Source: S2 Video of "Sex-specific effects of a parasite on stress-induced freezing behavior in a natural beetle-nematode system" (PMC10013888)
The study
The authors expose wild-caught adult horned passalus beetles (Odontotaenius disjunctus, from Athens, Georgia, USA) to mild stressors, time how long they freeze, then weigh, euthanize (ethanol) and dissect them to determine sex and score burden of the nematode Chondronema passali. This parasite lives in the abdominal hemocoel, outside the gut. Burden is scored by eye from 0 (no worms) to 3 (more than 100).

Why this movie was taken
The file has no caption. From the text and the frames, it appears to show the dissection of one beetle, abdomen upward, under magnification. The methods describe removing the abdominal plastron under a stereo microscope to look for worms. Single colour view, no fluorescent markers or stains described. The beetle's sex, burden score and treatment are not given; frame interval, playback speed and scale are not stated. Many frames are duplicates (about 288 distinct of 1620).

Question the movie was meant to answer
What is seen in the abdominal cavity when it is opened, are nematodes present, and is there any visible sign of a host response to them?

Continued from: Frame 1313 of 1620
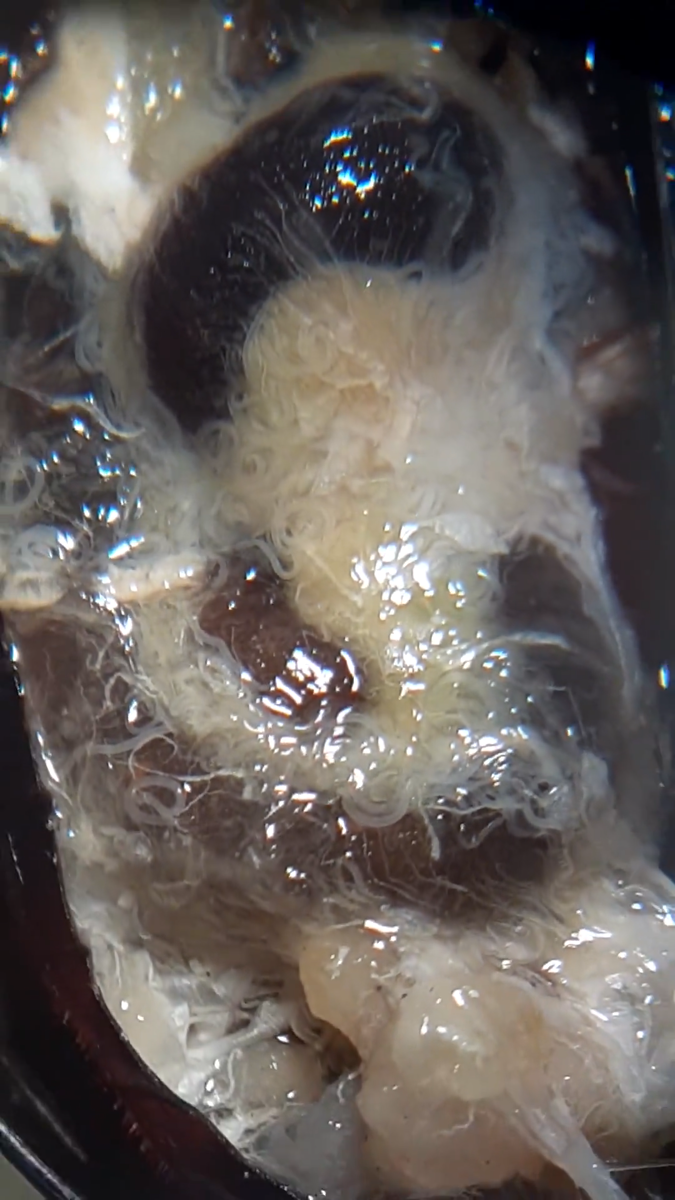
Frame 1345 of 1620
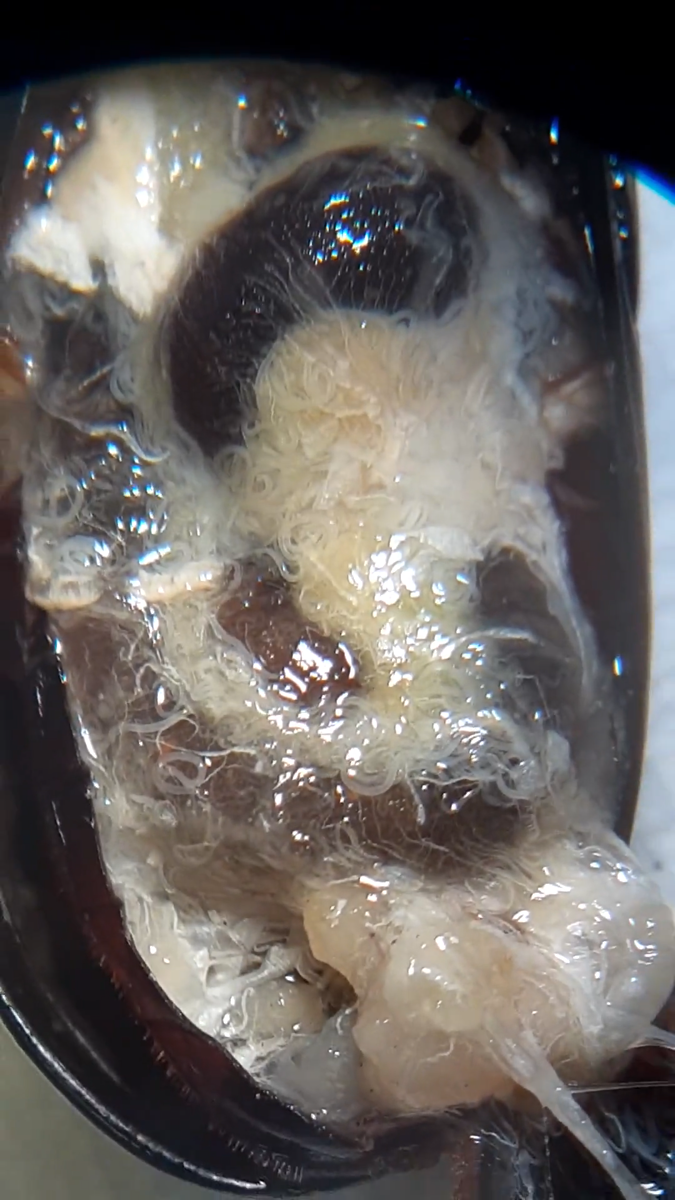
The nematodes again make no clear movement of their own as the view continues to zoom out. The flat coil by the beetle's right wall, the faint open loop behind it and the curled thread on the rounded body beside the posterior lobes all keep their shapes. Such a short interval neither weakens the earlier evidence of bending nor shows whether these particular *C. passali* are alive.

The wider view helps with the host's anatomy. The rigid rim curves around the rear of the abdomen and bears short bristles along its inner side, which supports the elytron reading. The pale strands in that corner are stiff and whiter, and some converge at the wall and broaden toward the lobes. They fit torn muscle or tracheae better than smooth, even-width worms.

The dark hollow there stays a gap between tissues, and no worm is visibly ringed by melanin.

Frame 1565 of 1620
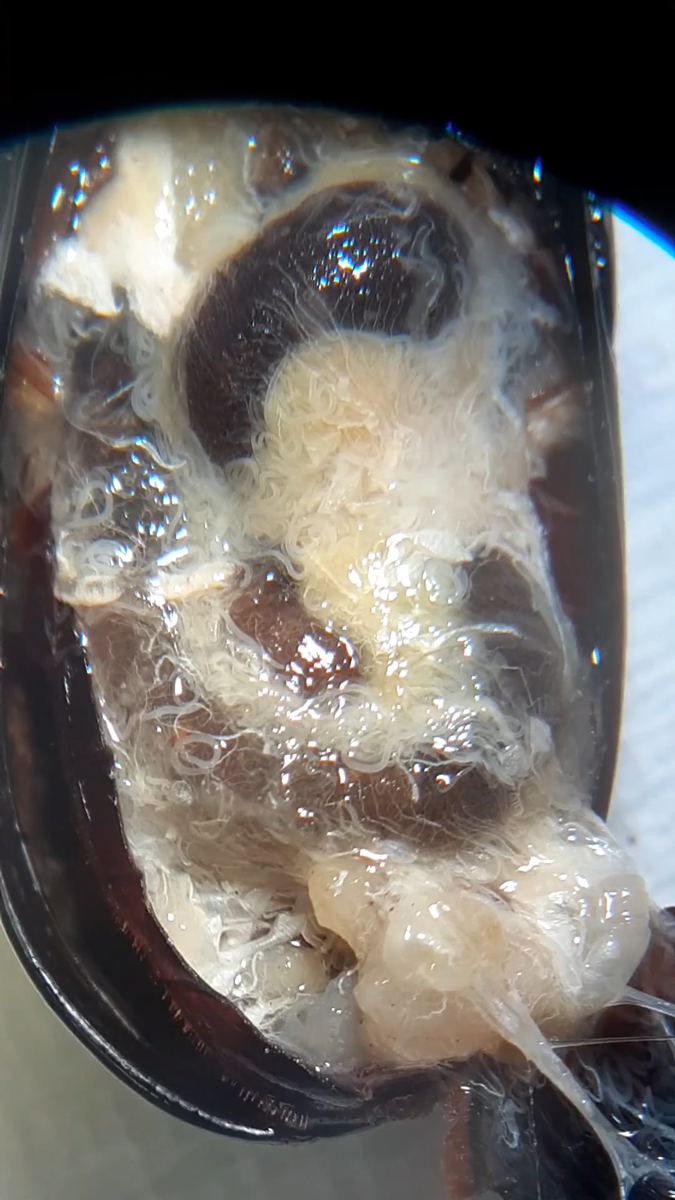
The nematodes are still bending at the end of the sequence. In the wet hollow on the beetle's right flank, just behind the front gut loop, a smooth, round loop slowly flattens into a narrower, angular one, and a second smooth body across the same hollow shifts its curve. The loop is probably the worm seen closing its hook there earlier. Both moves come after the zoom-out and a small shift of the whole carcass, while the tracheae of the front gut loop and the posterior lobes hold still. The flat coil by the right wall and most curls on the pale band and cream mass keep their main outlines, so activity is again patchy.

On the front gut loop, a pale, folded strand holds its bends and broadens into a hazy sheet on the gut wall. It is more likely loose trachea or torn connective tissue than a worm. The fine lines running from the cream mass across that loop stay in order, which supports tracheae.

The opened abdomen therefore shows many probable *C. passali*, some clearly alive, lying free around visibly unbroken gut, plausibly a heavy burden. No melanized capsule is visible, though hemocyte responses and deeper capsules cannot be excluded.

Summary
In life, the beetle's open hemocoel bathes its organs in hemolymph, giving parasites outside the gut access to dissolved nutrients and exposing them to hemocytes and melanizing enzymes. The intact cuticle shows no sign of what it contains (frame 1). The ventral shield then lifts (frames 149–197), exposing dark gut loops crossed by fine tracheae, a convoluted cream mass, and posterior lobes that are probably gonads and accessory glands. The host tissues respond only passively: the soft right wall stretches under forceps (frames 349–393) and recoils as soon as they slip off (about frames 391–397).

Smooth, even-width, unbranched threads lie among these organs, many coiled. With no instrument near them, some bend while adjoining tracheae and gut hold still. A body on the right flank closes its hook (frames 430–604) and then a ring (by frame 669). Several bend around the last gut loop and cream mass between frames 820 and 1237, most clearly an S that draws into a U (about frames 1000–1150). A flank loop, probably the first worm, narrows again between frames 1408 and 1561. These are almost certainly living nematodes, very probably *Chondronema passali*. Others, such as the flat coil by the right wall, show no clear bending, so activity is patchy. Real times are unknown.

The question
The movie answers most of it. The opened cavity holds gut, tracheae, probable reproductive organs and many loose worms (frames 225, 613 and 1565). Bending at several separate sites makes nematodes nearly certain; the species is inferred from host and site, and earlier work describes *C. passali* as the only worm parasite of this beetle's abdominal cavity [PMC4382113]. The burden looks heavy, plausibly score 3, but overlap prevents a count, and the cream mass may include midgut crypts.

No worm is visibly ringed by dark, melanized material at any stage, so I see no host response. Unmelanized hemocyte layers, soluble defences or deeper capsules could be missed. Earlier work reports that parasitized beetles raise their circulating hemocytes less after stress than healthy ones [PMC5746793], so a muted response is plausible, but nothing here tests it. With one beetle and no uninfected comparison, the movie says nothing about freezing behaviour.

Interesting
1. Some worms outlast their host's euthanasia, and are active soon after the cavity is opened and still at the end (frames 430–604 and 1408–1561). They may tolerate the ethanol, or little may reach the hemocoel. Survival is very likely, its cause unknown. Film worms at a known frame rate after measured ethanol exposures, alongside worms in saline.

2. Worms look densest on the cream mass and pale band beside the gut, and sparse on the posterior lobes (frames 613 and 1313). They might gather where nutrients leave the midgut, but dissection, draining fluid or the worms' own movement could produce this. Confidence is low. Flash-freeze intact beetles, section them or use micro-CT, and map worms relative to crypts and fat body.

3. The posterior lobes look full and rounded despite the apparent burden (frames 225 and 1565). If they are gonads and glands, infection has not grossly destroyed them, so its reproductive cost may be modest; earlier work notes that infected beetles seem able to rear young [PMC6530861]. Confidence is low because sex and normal size are unknown. Compare gonad mass, histology and gamete counts across burdens, controlling for sex, age and season.

